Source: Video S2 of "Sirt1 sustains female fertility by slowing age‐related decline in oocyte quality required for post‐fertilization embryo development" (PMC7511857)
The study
The authors delete exon 4 of Sirt1, part of its catalytic domain, only in growing mouse oocytes (Zp3-Cre; Sirt1 f/f, called OoSirt1 ΔEx4/ΔEx4), and compare oocytes, embryos and fertility with those of Sirt1 f/f controls in young and aged females.

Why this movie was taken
It shows the young-female, Sirt1-mutant condition in a test of in vitro oocyte maturation; Movie S1 is the matching young control. The oocyte was stripped of its surrounding follicular cells, released from the maturation inhibitor IBMX and filmed live by confocal microscopy in M16 medium. Single panel: brightfield (grey), chromosomes labelled with H2B-RFP (red), microtubules labelled with SiR-tubulin dye (green). The printed clock is hh:mm, from 00:00 to 16:15; 66 frames, so about 15 min apart. The paper's figure gives times relative to germinal vesicle breakdown; whether this clock uses the same zero is not stated. No scale bar in the frames.

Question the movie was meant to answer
How do the microtubules, the chromosomes and the cell's outline change over time in this oocyte, and when?

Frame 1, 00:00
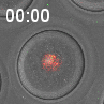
This is a fully grown mouse oocyte about to show whether it can complete meiosis I without functional Sirt1, a NAD+-dependent deacetylase of histones and other proteins. Until released, such an oocyte rests in prophase I inside a large nucleus, the germinal vesicle. IBMX holds it there by keeping cAMP high; washing it out normally lets CDK1 become active and the nuclear envelope break down. Lacking centrioles, the oocyte then builds its spindle from many acentriolar microtubule-organising centres and from microtubules nucleated near chromosomes. The spindle normally aligns the paired homologues, moves to the cortex on actin and, at anaphase, sends one set into a small polar body, before the egg arrests at metaphase II. The movie tests whether, and when, the mutant takes these steps.

At 00:00 the oocyte is at or near the start. H2B-RFP fills a broad, mottled, roughly central patch about the size expected of a germinal vesicle, so the chromosomes have not gathered on a plate. SiR-tubulin gives only a few faint specks on the H2B-RFP. Similar specks lie outside the cell, so they cannot be told from noise or spectral overlap, and no organising centre or spindle can be identified. No nuclear envelope is clearly resolved, so breakdown may be pending or just past. The cell is round, with no polar body visible.

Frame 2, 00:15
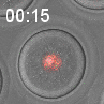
The oocyte has not visibly advanced in these 15 minutes and still appears to be at or just before germinal vesicle breakdown. H2B-RFP keeps the same broad, roughly round territory near the cell centre, brighter on one side. That persistence favours a nucleus that is still intact, because soluble H2B-RFP would probably spread into the cytoplasm and leave only condensed chromosomes bright once the envelope opened. The envelope itself is still not resolved, so a very recent breakdown cannot be excluded.

The SiR-tubulin specks among the chromatin are fainter and in different places, as noise would be, with no aster or microtubule ball forming. CDK1 activity has probably not yet reached the level that drives spindle assembly, though the movie does not measure it. The cortex remains smooth and round, as expected this early, so nothing here yet separates mutant from normal behaviour.

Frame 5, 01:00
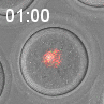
The oocyte still appears to be held in prophase I an hour into the clock. H2B-RFP keeps the same rounded territory through the interval, with the same brighter side. The signal neither disperses nor resolves into separate condensed chromosomes, so the nuclear envelope is probably still intact. The brighter side coincides with a compact body that also stands out in brightfield, most likely the nucleolus with chromatin packed around it, as in many fully grown oocytes. A persisting nucleolus is a further sign that the nucleus has not yet broken down.

Two or three SiR-tubulin spots now lie at one edge of the chromatin. They could be organising centres at the nuclear surface, but they are no stronger than the earlier flicker and form no aster.

In other mouse oocytes, clumped chromosomes sit on a microtubule ball by 1–2 hours after breakdown (PMC4418673). The absence of one suggests that the clock does not start at breakdown, unless dye labelling is weak. A wait of this length after IBMX release is not clearly abnormal, so it reveals no Sirt1 defect.

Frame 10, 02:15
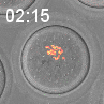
The oocyte has now left prophase I: germinal vesicle breakdown most likely occurred between about 01:30 and 01:45. Before that, between 01:00 and 01:30, the whole nuclear territory shifts from near the centre to about a quarter of the cell radius off centre, either by nuclear movement or by a roll of the oocyte. Until 01:30 H2B-RFP stays diffuse around a round body, probably the nucleolus. By 01:45 that body is gone, the haze has cleared and bright, compact chromosome clumps remain. Loss of unbound H2B-RFP into the cytoplasm, together with condensation, would explain this change. CDK1 is presumably now active enough to drive both, so this mutant can resume meiosis, and the clock does not start at breakdown.

By 02:15 the chromosomes form a loose, off-centre cluster of clumps and short curved pieces, with one lying apart. Their arrangement keeps changing, with no plate. The SiR-tubulin signal over them roughly doubles between 01:45 and 02:15 while H2B-RFP barely brightens, which favours microtubules assembling around chromosomes over spectral overlap alone. No separate microtubule ball or poles are visible, as is plausible this soon after breakdown.

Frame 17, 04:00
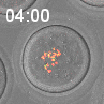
The oocyte is in prometaphase I: its condensed chromosomes have scattered from their cluster and keep rearranging without reaching a plate. Between 02:30 and 03:00 H2B-RFP spreads into chains and clumps around a sparser middle. From 03:30 the main group partly regathers nearer the cell centre, while a short string stays apart on the opposite side from the earlier outlying chain.

In other mouse oocytes, chromosomes individualise and move outward over a growing microtubule ball, then form a belt as the spindle becomes bipolar. This dispersal is probably that step. From 02:45 very faint SiR-tubulin fills the gaps between the scattered chromosomes, above the level in the cytoplasm and absent just outside the array, as expected of a sparse microtubule mass within it. Neither a dense ball nor poles can be made out.

Roughly 2¼ hours after breakdown, lack of alignment is not abnormal. The wide scatter may mean that few microtubules hold the chromosomes together, unless dye labelling is poor. The cortex remains round.

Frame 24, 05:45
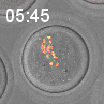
The oocyte is probably building an elongated, bipolar meiosis I spindle on which the homologue pairs are not yet aligned. By 04:30 most chromosomes have gathered into a rough ring around a sparser middle, resembling the prometaphase belt of other mouse oocytes. From 05:00 the array lengthens along one axis, reaching about half the oocyte's diameter by 05:45. Some chromosomes form streaks roughly parallel to it, as expected if microtubules pull homologous centromeres toward opposite poles. Small chromosome clumps lie at both ends, probably near the poles and not yet brought to the equator. By 05:45 chromosomes are strung along much of the axis, with no plate.

The SiR-tubulin between the chromosomes roughly doubles from 04:00 and extends out to the end clumps, so microtubules are probably accumulating along the same axis, though the signal is still too faint to outline poles. One end of the array has neared the cortex, by elongation, migration or both. About four hours after breakdown, incomplete alignment could still be normal; the cortex shows no polar body.

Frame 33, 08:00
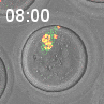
The oocyte now has a clear meiosis I spindle, which is moving to the cortex while most chromosomes congress. SiR-tubulin becomes clearer from about 06:30, at first beyond the chromosomes at the leading end and by 07:45 beyond the main chromosome mass at both ends. This supports the bipolar spindle I inferred at 05:45, with microtubules probably becoming denser or better labelled. By 06:45 the leading end is close to the cortex. By 08:00 the trailing end has also moved outward and the spindle's middle has shifted by about a fifth of the cell radius while its length falls only slightly. The spindle has therefore migrated rather than just changed length, presumably by actin-driven transport as in other mouse oocytes. As it arrives it also tips away from pointing straight outward.

The chromosomes strung along the trailing half have joined a compact central mass by 08:00, mostly between 07:30 and 08:00, though not in a tidy plate. One clump has probably stayed near the leading pole since 05:45 and now touches the cortex; another lies beside the mass. If the polar clump is an uncongressed homologue pair, it risks missegregation. No second comparable chromosome set or polar body appears, so anaphase has not begun. About 6¼ hours after breakdown, that is not late.

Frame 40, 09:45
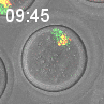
The oocyte now has a compact chromosome group on a spindle that has turned and shifted along the cortex, still without visible anaphase. By 08:30 the homologue pairs form a rounded mass closer to the cortex and the spindle looks much shorter, as expected if it has tipped and is now viewed nearly end-on. The cortex over it swells outward by roughly a tenth of the cell radius at 08:45 and subsides again by 09:45, perhaps from chromosome-induced changes in the actin cortex or from pressure by the spindle. The polar clump fades from 08:15 and is no longer distinct by 08:45. It may have congressed or left the focal plane, so its missegregation risk is unresolved.

From 09:00 less than two-thirds of the earlier H2B-RFP area remains in view, although no chromosomes have separated, so part of the group lies out of focus. By 09:45 a broad SiR-tubulin array lies near the cortex on one side of the chromosomes, with only faint signal beyond them. Most simply, the spindle is tilted with one half out of focus, though it might carry its chromosomes off-centre. It now lies more nearly along the cortex than at 08:00; most mouse oocytes begin anaphase with one pole facing outward, though some do not (PMC6168559). About 8 hours after breakdown, the absence of a polar body is still not clearly late.

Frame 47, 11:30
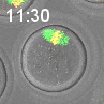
The oocyte now holds its homologue pairs on a metaphase plate in a well-formed bipolar spindle, most simply a metaphase I spindle that has not entered anaphase. SiR-tubulin appears on the second side of the chromosomes at 10:00 and flanks them clearly by 10:30, so the one-sided array at 09:45 was probably a tilted spindle partly out of focus. The chromosomes already lie in a band across the spindle by 10:30; by 10:45–11:00 it is slightly narrower and more solid, and it then keeps its width, as expected if kinetochore fibres pull evenly toward both poles. Microtubule signal also strengthens, through denser fibres, better focus or dye uptake.

The spindle reverses its course along the cortex at about 10:30, moving back toward its earlier position, but stays nearly parallel to the membrane. That orientation is typical of metaphase II, yet no separating chromosome sets or polar body were seen; an extrusion outside this plane cannot be excluded. Nearly 10 hours after breakdown, anaphase I would normally be due or slightly late, since other mouse oocytes enter it at about 7–9 hours (PMC6168559), so checkpoint delay is possible but unproven.

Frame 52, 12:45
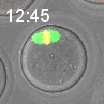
The oocyte remains at metaphase, most simply metaphase I, with its homologue pairs held under tension while the spindle moves around the cortex. H2B-RFP stays in one band through the interval, and the spindle barely lengthens, so neither chromosome separation nor anaphase elongation has begun. SiR-tubulin fills the weaker half by 12:45, leaving two similar halves, through microtubule growth, dye accumulation or a spindle lying flatter in the focal plane.

Mostly after 12:00, the spindle travels about 25° around the cortex and turns by nearly as much, so it stays only some 10° off parallel to the membrane, with the same pole slightly closer. Cortical actin may be moving it, or the whole oocyte may be rolling inside its zona.

About 11 hours after breakdown, a good-looking plate without a visible polar body hints at delayed anaphase. Unsatisfied checkpoint signalling or slow APC/C activation could explain that, but the control's timing is needed to implicate Sirt1.

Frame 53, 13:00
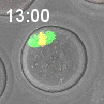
The oocyte is still at metaphase, probably metaphase I, and its spindle has drifted a further 12° or so around the cortex. H2B-RFP stays in one plate of unchanged width and the SiR-tubulin spindle keeps its length, so cohesin probably still holds the homologues together and anaphase has not begun. The spindle again turns by about as much as it travels, so it remains nearly parallel to the membrane and its nearer pole comes no closer. This fits actin-driven sliding or rolling of the whole oocyte, and the shifting cytoplasmic granules do not settle which.

The membrane over the spindle is at most very slightly raised, by a few percent of the cell radius, and this low swell lies where the spindle is while the part just left behind sinks back. Chromosomes near the cortex normally induce an actin-rich, myosin-ringed domain through Ran-GTP, which could deform the membrane this way, but so small a change could also come from focus. No discrete protrusion, furrow or polar body is visible more than 11 hours after breakdown, so the possible anaphase delay remains.

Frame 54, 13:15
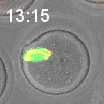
The oocyte has entered anaphase I and turned its spindle outward: between 13:00 and 13:15 the single plate splits, and H2B-RFP now marks a chromosome group near each end of the spindle, one almost at the cortex and the other deeper in the cytoplasm. APC/C has presumably activated separase, which cleaves arm cohesin and frees the homologues. The spindle is barely longer, so chromosome movement toward the poles accounts for most of the separation so far. This supports metaphase I for the long-held plate.

A broad H2B-RFP streak still joins the groups along one side of the spindle. It could be lagging homologues or a chromatin bridge, or simply chromosomes caught mid-movement; only its persistence would suggest missegregation.

In the same 15 minutes the spindle swings by about 50° relative to the membrane, from nearly parallel to within about 30° of pointing straight out. Rolling of the whole oocyte would carry spindle and cortex together, so this is a real reorientation, probably driven by actomyosin. The membrane flattens beside it into a shoulder at the outer pole, probably early polar body formation. No furrow has closed. Anaphase comes about 11½ hours after breakdown, against about 8¼ hours in the study's matching control oocyte; one oocyte of each cannot show a Sirt1 effect.

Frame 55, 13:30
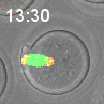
The oocyte is completing anaphase I and starting to extrude its first polar body. The two homologue sets have drawn further apart to the very ends of the spindle, which is modestly longer, so anaphase B-type elongation has joined the poleward movement seen at 13:15. SiR-tubulin now fills the space between the sets, with little beyond them, as expected when kinetochore fibres shorten and overlapping midzone microtubules form a central spindle.

The H2B-RFP streak joining the groups has almost gone, so most of it was chromosomes in transit rather than a lasting bridge. One small midzone patch remains, either a lagging chromosome or signal overlap.

The spindle now points almost straight outward, with the outer set inside a small cortical protrusion. The membrane folds in clearly on one side, with a slighter notch opposite, so furrowing is probably under way, presumably through RhoA-driven actomyosin contraction. The spindle still spans the neck, so the polar body is not yet separate.

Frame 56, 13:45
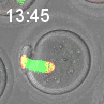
The oocyte is deepening the furrow around its first polar body, while the chromosomes have almost stopped separating. The membrane now runs inward along the lobe's inner face to the spindle, and the oocyte surface has drawn back from it, presumably as a contractile actomyosin ring tightens. The other side of the neck is less clearly closed. The fold meets the spindle close to the outer chromosome set rather than at its middle, because most of the spindle, including the midzone, still lies inside the egg.

The spindle is little longer than at 13:30, so most elongation is over, and its inner end has swung sideways. SiR-tubulin tapers and dims at the neck, probably because the furrow is squeezing the microtubules, but they have not condensed into a midbody, so cytokinesis is incomplete.

The small midzone H2B-RFP patch has gone, which argues against a persistent laggard in this plane. Both sets are compact, but this cannot reveal whether their chromosome numbers are equal.

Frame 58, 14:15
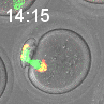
The oocyte is close to pinching off its first polar body. By 14:00 SiR-tubulin is waisted into an hourglass, and by 14:15 a narrow, still continuous bundle joins the two halves, as expected when a contractile ring gathers the central spindle into a midbody. The membrane now folds in on both sides, but abscission is not evident.

The inner chromosome set moves toward the neck as the egg's half of the spindle shortens, while the part beyond the neck lengthens. The constriction, near the outer set at 13:45, therefore lies close to the spindle's middle by 14:15. The spindle has probably been pushed outward through the neck: in other mouse oocytes, actin-driven spindle movement continues after anaphase onset, and furrowing normally becomes acute when the midzone reaches the base of the protrusion (PMC6168559). This keeps the inner set near the cortex, where the metaphase II spindle normally forms, and the polar body small. The outer set spreads along the polar body's far membrane, while that body broadens into a flattened lens beneath the zona.

No H2B-RFP bridge crosses the neck, although small chromosome projections flank the inner set.

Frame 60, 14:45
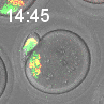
The oocyte has passed directly from meiosis I into building its second spindle, and its polar body now looks separate. At 14:30 a thin SiR-tubulin bridge still runs through the neck, but the egg's half-spindle has shrunk and its chromosomes have begun to spread. By 14:45 the bridge is broken in this plane, leaving short microtubule stubs on either side of a membrane-lined gap. Abscission is possible, though a midbody could remain out of focus.

Within those last 15 minutes the egg's chromosomes spread into an elongated array along the cortex, with SiR-tubulin now woven among them and reaching both ends. This looks like prometaphase II: CDK1 is presumably rising again as cyclin B reaccumulates, rebuilding a spindle around the chromosomes without an intervening nucleus. H2B-RFP remains clumped, as that requires, and no plate has formed.

The polar body's chromosomes instead stay packed at its far end, beside a leftover half-spindle.

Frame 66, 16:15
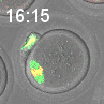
The oocyte has finished building its second spindle and ends the movie in a metaphase II-like state, about three hours after anaphase I began. By 15:00 SiR-tubulin extends past the chromosomes at both ends. The scattered array then draws into a broad central block by 15:30 and a narrower band by 16:15, as expected when sister kinetochores attach to opposite poles. Small H2B-RFP patches toward the poles at 15:45 and 16:00 are gone by 16:15, so they were probably late-congressing chromosomes or signal overlap.

The spindle keeps about the same length and stays nearly parallel to the cortex throughout, as is typical of metaphase II. From 15:15 it slides about 35° around the cortex, away from a polar body that stays in place. That landmark shows true movement along the cortex rather than rolling of the whole oocyte, presumably on actin. The egg membrane now runs smoothly past the polar body, supporting abscission. The polar body's chromosomes remain compact in a flattened streak among residual microtubules.

This mutant therefore completes the visible steps of maturation. Its egg chromosomes form no nucleus, unlike those of most oocytes that extruded a polar body under the pan-sirtuin inhibitor nicotinamide (PMC4418673). CSF arrest, correct chromosome number and a Sirt1-dependent delay remain untested here.

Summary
A fully grown oocyte matures by leaving prophase I, building a spindle without centrioles, discarding one homologue set in a small polar body and rebuilding a spindle for metaphase II. This Sirt1-mutant oocyte took each of these visible steps. Its diffuse H2B-RFP territory resolved into condensed chromosomes between 01:30 and 01:45, marking probable germinal vesicle breakdown. The chromosomes scattered by 03:00 around faint microtubules, formed a rough belt by 04:30 and lay along an elongating array by 05:45. A spindle was clear from about 06:30–07:00 and had moved to the cortex by 08:00. A compact metaphase plate was in place by 10:45–11:00 and persisted until 13:00. Anaphase I began between 13:00 and 13:15, presumably when separase cut arm cohesin, as the spindle swung to point outward. The furrow followed at 13:30, and the polar body looked separate by 14:45. The egg's chromosomes never visibly decondensed, consistent with CDK1 activity recovering without an interphase. They rejoined a spindle from 14:45 and formed a metaphase II-like plate by 16:15.

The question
The movie answers most of the question clearly for this one oocyte. The chromosomes go from a nuclear territory (00:00) to scattered clumps (04:00), one plate (11:00–13:00), two sets (13:15–13:30) and a new plate (16:15). Microtubules form a clear spindle from about 06:30–07:00, narrow at the neck at 14:15 and rebuild a bipolar spindle by 16:15. The outline stays nearly round, apart from a passing cortical swell over the spindle near 08:45, then forms a shoulder at 13:15 and a polar body from 13:30. Early microtubules are answered only partly, because SiR-tubulin is faint. Anaphase came about 11½ hours after breakdown, later than in the matching control oocyte (about 8¼ hours) and than the 7–9 hours reported elsewhere (PMC6168559). In another study, however, only about 60% of control oocytes had a polar body by 12 hours, and a pan-sirtuin inhibitor did not change that timing (PMC4418673), so single oocytes cannot establish a Sirt1 effect.

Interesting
The plate looked well formed for about two hours before anaphase. Checkpoint signalling from a few poorly attached homologues, or slow APC/C activation, could cause this. My confidence in the wait is high, but low that Sirt1 loss causes it. Imaging securin or cyclin B destruction, with and without the checkpoint inhibitor reversine, in many mutants and controls would test it.

The spindle lay within about 15° of parallel to the cortex from about 10:30 until 13:00, then swung about 50° by 13:15 and pointed straight out by 13:30. Rolling of the oocyte cannot produce that turn. The control's spindle also looked nearly parallel before anaphase, so this orientation need not be a mutant trait. My confidence in the rotation is high and in its cause low; actin or myosin inhibition at anaphase onset would test it.

The chromosomes stretched over about half the oocyte's diameter at 05:45–06:30, further than in the control oocyte, with one clump near a pole until about 08:15 that could be a homologue pair with faulty attachments. Sparse microtubules could explain the spread, but dye labelling may differ. My confidence is low, because the clump may have congressed or left focus. Kinetochore tracking in full z-stacks, followed by chromosome counts in the same egg, would show its fate.

